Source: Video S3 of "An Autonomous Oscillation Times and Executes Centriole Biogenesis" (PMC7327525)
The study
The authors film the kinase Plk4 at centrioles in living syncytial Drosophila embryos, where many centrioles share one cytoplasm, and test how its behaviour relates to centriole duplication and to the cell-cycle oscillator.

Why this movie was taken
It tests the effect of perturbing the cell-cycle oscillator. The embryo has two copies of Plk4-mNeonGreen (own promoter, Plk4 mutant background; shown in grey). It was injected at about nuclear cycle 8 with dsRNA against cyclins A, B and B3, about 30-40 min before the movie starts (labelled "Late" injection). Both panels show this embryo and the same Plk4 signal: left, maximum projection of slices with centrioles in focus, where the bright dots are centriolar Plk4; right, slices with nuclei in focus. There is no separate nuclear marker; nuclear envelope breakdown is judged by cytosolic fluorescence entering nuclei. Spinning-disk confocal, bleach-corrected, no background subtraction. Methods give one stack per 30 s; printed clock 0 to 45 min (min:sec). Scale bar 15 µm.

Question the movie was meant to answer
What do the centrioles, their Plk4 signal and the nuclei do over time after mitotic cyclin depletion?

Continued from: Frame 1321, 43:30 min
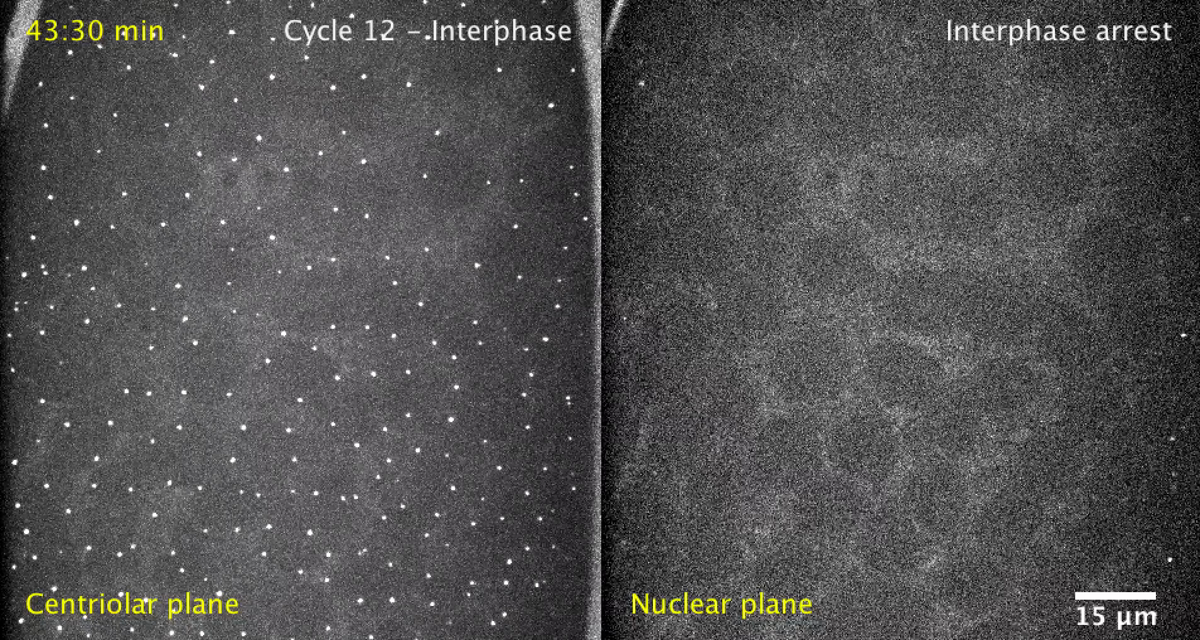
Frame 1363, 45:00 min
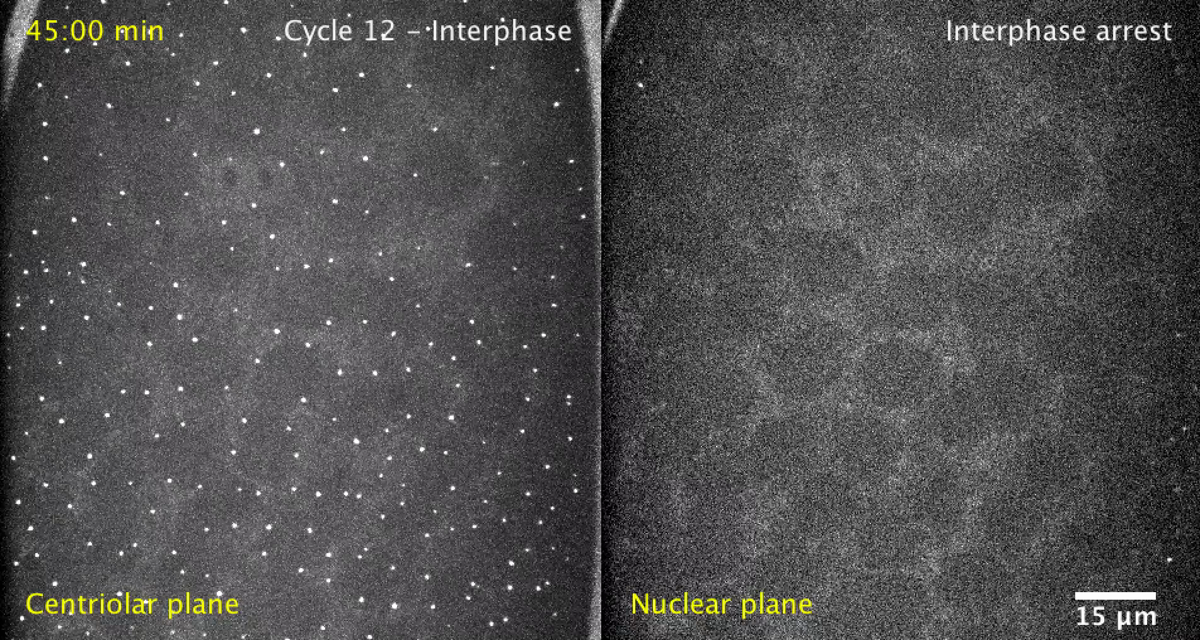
The embryo ends the movie still arrested in interphase, about 42 minutes after its labelled start. The nuclei remain large discs that exclude Plk4, including neighbours clearly outlined by brighter cytoplasm at 45:00, so their envelopes are closed and Cdk1-cyclin activity has probably stayed too low for mitosis.

The centrioles mostly shift together with their neighbours. One or two pairs may widen by about half a micrometre, but at least one about 2 µm apart keeps its spacing, and no group of single centrioles splits. Plk4 persists on most of them with only uneven flicker.

Over the whole arrest, centriolar Plk4 fell to a low around 16:30, rose again to a second high near 28:00 and eased back by about 33:30, while the centrioles separated into pairs and roughly doubled per nucleus without nuclear division. Plk4 recruitment and centriole disengagement can thus run one further round without a full mitotic cyclin cycle, though less synchronously. The daughters that came away were probably built early in this interphase, under the first Plk4 pulse; whether the second pulse built another generation cannot be seen, since none has separated by 45:00.

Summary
In the syncytial embryo, Cdk1-cyclin normally drives mitosis, while Plk4 starts one daughter per mother centriole in each S phase. Enough cyclin remained for the embryo to finish cycle 11 mitosis and enter cycle 12 interphase (labelled from 03:00; arrest from 04:00). Paired centrioles separated as mitosis ended (about 00:30-02:00) and spread by 04:00, roughly doubling the dots. Centriolar Plk4 rose from mitosis to a peak near 06:00, then fell by about a third by 12:00. The nuclei closed and excluded Plk4, and by 18:00 had missed their expected mitosis, probably because new cyclin was too scarce to activate Cdk1.

Plk4 was lowest around 16:30, rose again to a second high near 28:00, and eased by about 15% by 33:30 before levelling off. Centrioles split into pairs from about 21:00 to 30:00, most simply because daughters built early in the arrest disengaged. The partners spread slowly and unevenly, probably moved by microtubule motors. After that mainly stragglers parted. The nuclei stayed closed and did not visibly divide. Cytoplasm flowing along the embryo first stretched the array (12:00-18:00) and then compressed it (18:00-30:00).

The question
The nuclei arrest in interphase after one last mitosis. They still exclude Plk4 at 18:00, 30:00 and 45:00, with no envelope breakdown, although focus and noise blur some views.

The centrioles separate again without mitosis. Resolved dots in a fixed area rise from about 90 at 18:00 to about 190 at 30:00. Compression packs in more nuclei too, but dots per nucleus still rise from about two to between three and four. This strongly suggests one full round of disengagement.

Plk4 goes through a second, shallower rise and fall in the arrest. The rise is clear relative to the cytosolic haze; the later fall is small, and the brightest dots are saturated, so amplitudes are rough. The daughters that separated were probably built under the first pulse, so the movie does not show whether the second pulse built more. Later asynchronous Plk4 cycles cannot be excluded.

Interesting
1. Neighbouring centrioles separate minutes apart (21:00-30:00) despite sharing cytoplasm, whereas nearly all poles split within about 90 seconds at the last mitosis. Cdk1-cyclin may synchronise centrioles that otherwise keep local time. The staggering is clear; its cause is a guess. Track Plk4 and separation at each centriole in arrested and control embryos.

2. Daughters apparently disengage without mitosis, then no further shared round follows by 45:00. In other cyclin-RNAi embryos centrosomes reach about eight per nucleus, and adding Frühstart, a Cdk1/Cdk2 inhibitor, holds them at two (PMC7608951). So residual Cdk activity, perhaps Cdk2, may still help, and this embryo may only be slow. I am fairly confident of the release but not of the stop. Film Plk4 with Sas-6 and Asterless for longer, and inhibit Cdk2 or Polo during the arrest.

3. The nuclei enlarge during the arrest, from about 9 µm across at 12:00 to roughly 10-12 µm by 33:30. Continued import may enlarge them; re-replication is less likely, since embryos arrested by cyclin RNAi plus Frühstart showed almost none (PMC7608951). I am fairly sure of the growth before 18:00 and less sure of any after, as focus affects outlines. Measure volumes with a nuclear marker, and block import.

